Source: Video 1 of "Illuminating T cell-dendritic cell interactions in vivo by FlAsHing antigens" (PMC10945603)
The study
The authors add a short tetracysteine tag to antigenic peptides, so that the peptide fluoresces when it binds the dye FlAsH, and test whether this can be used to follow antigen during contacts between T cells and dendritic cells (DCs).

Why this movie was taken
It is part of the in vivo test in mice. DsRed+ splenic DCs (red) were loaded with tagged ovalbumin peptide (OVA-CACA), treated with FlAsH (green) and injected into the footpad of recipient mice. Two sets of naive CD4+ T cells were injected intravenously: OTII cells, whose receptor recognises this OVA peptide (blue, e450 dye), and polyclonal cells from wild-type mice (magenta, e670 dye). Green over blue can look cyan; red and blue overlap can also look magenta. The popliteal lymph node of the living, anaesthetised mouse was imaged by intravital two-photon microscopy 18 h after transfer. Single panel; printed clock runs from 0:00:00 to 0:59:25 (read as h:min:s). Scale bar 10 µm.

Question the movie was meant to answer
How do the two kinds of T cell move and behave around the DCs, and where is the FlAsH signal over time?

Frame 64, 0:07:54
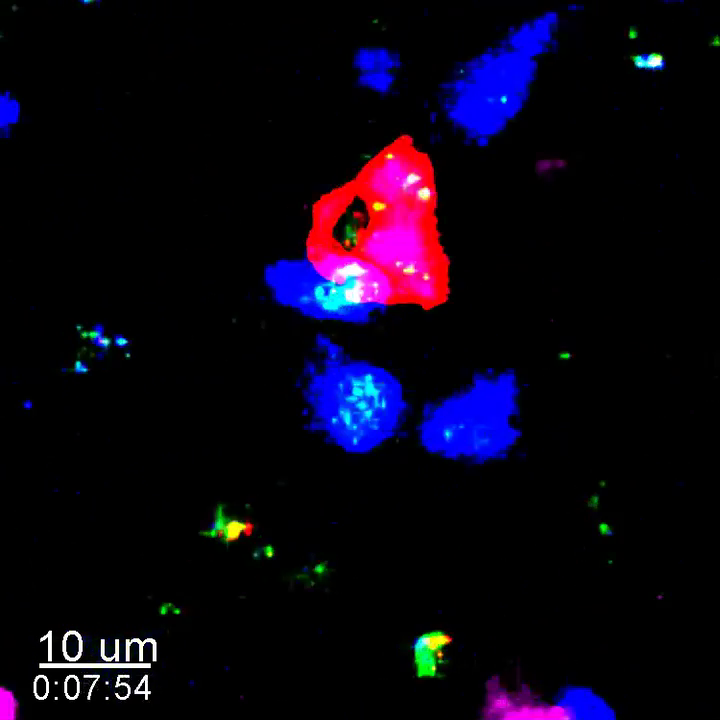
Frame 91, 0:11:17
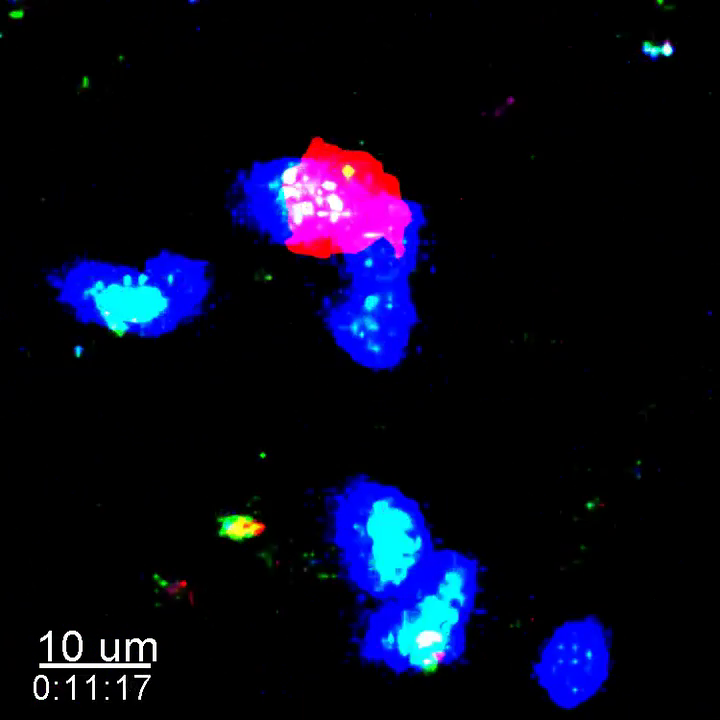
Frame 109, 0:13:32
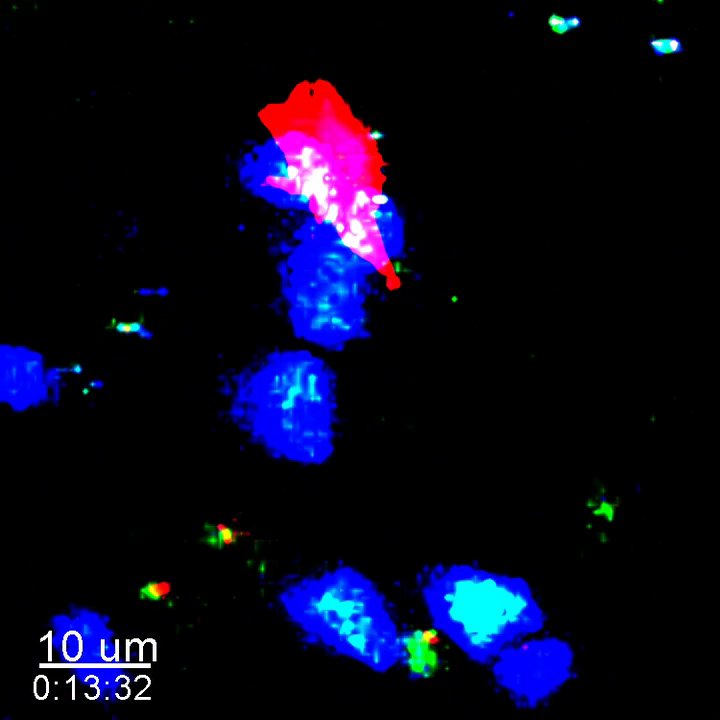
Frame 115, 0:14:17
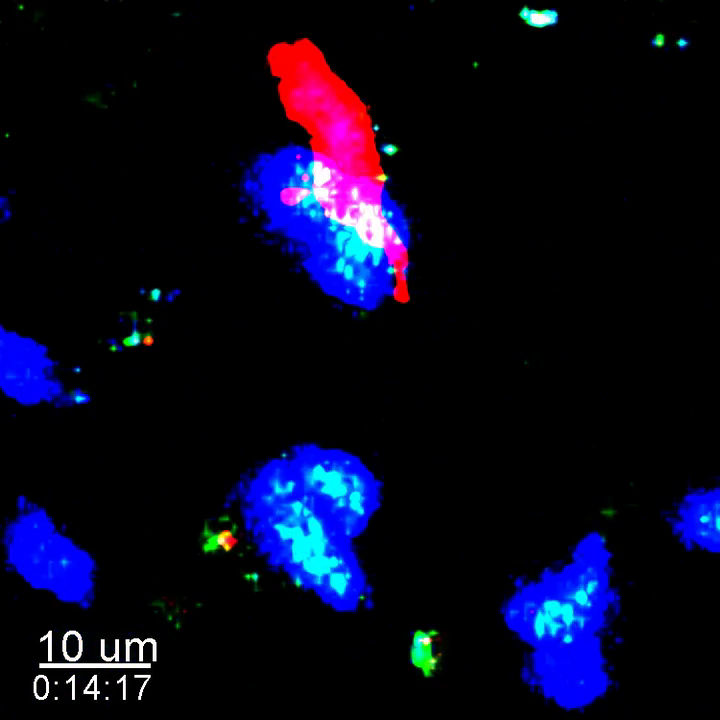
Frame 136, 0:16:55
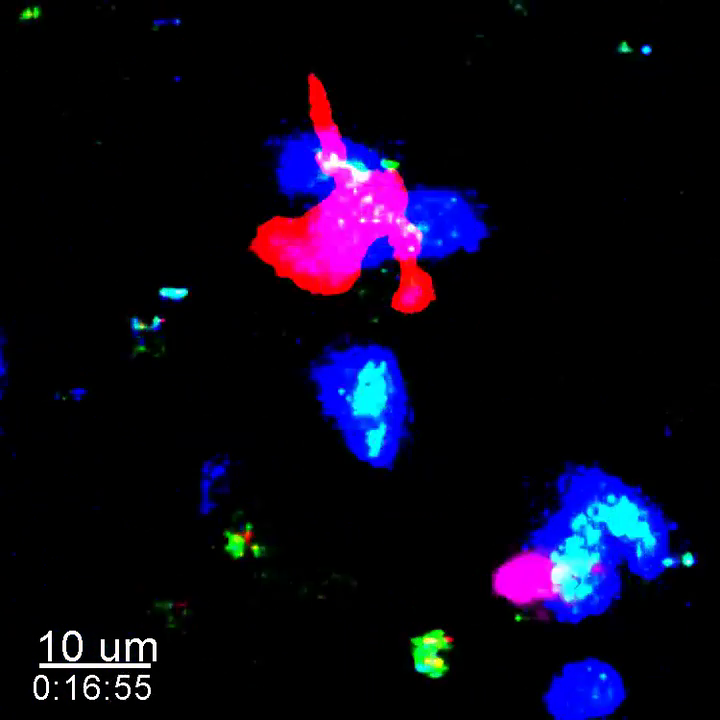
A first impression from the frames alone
A FlAsH deposit seems fixed for most of the hour while the DC repeatedly encircles, covers and uncovers it. Seen: FlAsH lies inside the DC's ring at 0:06:46-0:08:16, in its horseshoe at 0:21:49, in its C-shaped bend at 0:29:42-0:32:43, under or on its body around 0:38:44-0:48:53, in the fork at 0:52:16-0:54:09, under a lobe at 0:57:32-0:58:40, and exposed against an OTII cell at 0:59:25. Across the sampled frames it stays in nearly the same place and shifts only about as much as the distant fragment. Earlier notes treated these sightings separately as debris or DC endosomes. Inference: this may be one anchored antigen depot, held by matrix, a stromal fibre or an unlabelled resident phagocyte, around which the DC pivots. Some puncta read as DC endosomes would then not belong to the DC. The recurrent DC holes could contain an unlabelled cell.

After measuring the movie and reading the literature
Antigen speck stays put while dendritic cell moves
In the last 13 minutes of this one-hour movie a green speck stays at nearly one place in the lymph node while a dendritic cell slides off it and back over it, so that one speck is probably not carried inside the cell; it may have been there longer, and nothing shows that the cell circles it on purpose.

What cannot be claimed comes first. One fixed deposit lasting most of the hour is not secured, and pivoting around it is not supported. Depth, dye identity and the holder of the speck could not be tested in this projected, rendered movie.

What remains is narrower: one speck, one dendritic cell (DC), 13 minutes. The movie holds 159 distinct time points, which I registered to two remote green fragments with an accuracy of about 1-2 µm. A compact focus near the DC is the strongest green hotspot in its territory. From about 46 minutes it can be followed by eye: at the DC's margin, under its body, bare as the DC withdraws, then covered again, finally overlapped by an OTII cell.

When the place was free of DC and mostly of blue, the focus was detected in 9 of 9 time points at 46-59 minutes; other positions never exceeded 0.75. Three other registrations gave 9/9, 8/8 and 8/8. These points form only three bare episodes. While covered, the focus followed the DC centroid with a slope of 0.10-0.17, where cargo should give about 1, although the correlation was positive. So this speck is probably outside that DC.

Earlier evidence weakens stepwise. At 19-46 minutes the mean registration gives 10/11, but single-fragment registrations give 9/15 and 2/7, and a 0.9 µm radius 3/11. At 0-19 minutes it is 7/16, no better than many positions. Bare brightness rises from 0 to 115 to 239 across these windows, so late arrival or deposition is possible. The early 'ring' sightings may be other particles: at least three foci lie within about 6 µm. Free tracking linked 59 of 61 steps, but its small range is not distinctive.

Encirclement is ordinary: positions covered equally often are as often enclosed, edged, or covered and uncovered. A DC that lingers will cross whatever lies there.

Debris in or on an unlabelled stationary cell is the simplest explanation, inferred from colour and immobility. Stationary macrophages capturing fragments are known in germinal centres, and injected DCs appear to pass antigen to resident DCs. Autofluorescence remains possible. Video 2 cannot test the point.

The paper mentions FlAsH in DCs and OTII cells but not free static specks, which Fig 3f shows without comment; the other figures opened do not track them. The useful residue is a caution: green over a DC in a projection need not be that DC's cargo.

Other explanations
1. Endosome or surface cluster of this DC. Against: it stays when the DC withdraws (7-point bare episode, about 54-56 min) and slope to the DC is 0.10-0.17. For: weak positive correlation. 7%. Other puncta over the DC may be its own.
2. Several particles joined by eye. For: at least three foci; registration-dependent result at 19-46 min; 7/16 and low brightness at 0-19 min. About 8% within 46-59 min, 40% for 19-46 min against later, 65% for the whole hour.
3. Material dropped by this DC during the movie. For: bare brightness rises from 0 to 115 to 239. Against: focus change, occlusion and position error could do the same. 15%, not separable here.
4. Autofluorescent granules of a resident macrophage rather than FlAsH. For: static, some red, looks like other debris. No control in this movie. 25%, compatible with a fixed position.
5. DC pivots around or is drawn to the deposit. Against: all three geometric measures ordinary. 5%.
6. Stuck pixel or display artefact. Against: varies in shape and drifts with tissue. 1%.
These overlap: 3 and 4 concern origin, 1, 2 and 6 concern identity.

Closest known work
Nearest: PMC7614509 (opened in passages): intravital lymph node imaging in which stationary tingible body macrophages capture dead cell fragments. Same: fragments held by non-migratory cells. Differs: germinal centre B cell debris and a labelled holder. Left as new: one unexplained static FlAsH speck passed over by a transferred DC, holder unseen.
PMC7259537 (opened in passages): injected DC vaccines appear to pass antigen to resident XCR1+ DCs. Differs: function and contact data, no fixed speck in the passages read.
PMC7616026 (opened in passages): migratory DCs pass punctate antigen to resident DCs; sorted cells and flow cytometry.
PMC8116055 (opened in passages): lymphatic endothelium archives antigen and exchanges it with migratory DCs over days to weeks; PMC5725486 likewise (abstract only).
PMC3556784 (abstract only): DCs spread and migrate along podoplanin-rich stroma.

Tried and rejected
Single-fragment jitter correction (fast motion uncorrelated). Occupancy null including DC and T cell signal (S2 0.90, maximum 0.55 at 37-59 min), replaced by the bare-position null. Tight position spread as proof: bounded by the search radius. Free-track range as proof: other peaks tracked the same way stay in similar ranges. Window-by-window densest focus, within about 2 µm of S2 in 5 of 6 windows but in only about half or fewer of the time points per window. Robustness to registration and radius: holds at 1.6 µm for 46-59 min, fails for 19-46 min. Pivoting: ordinary in all three measures. First script failed on an import.

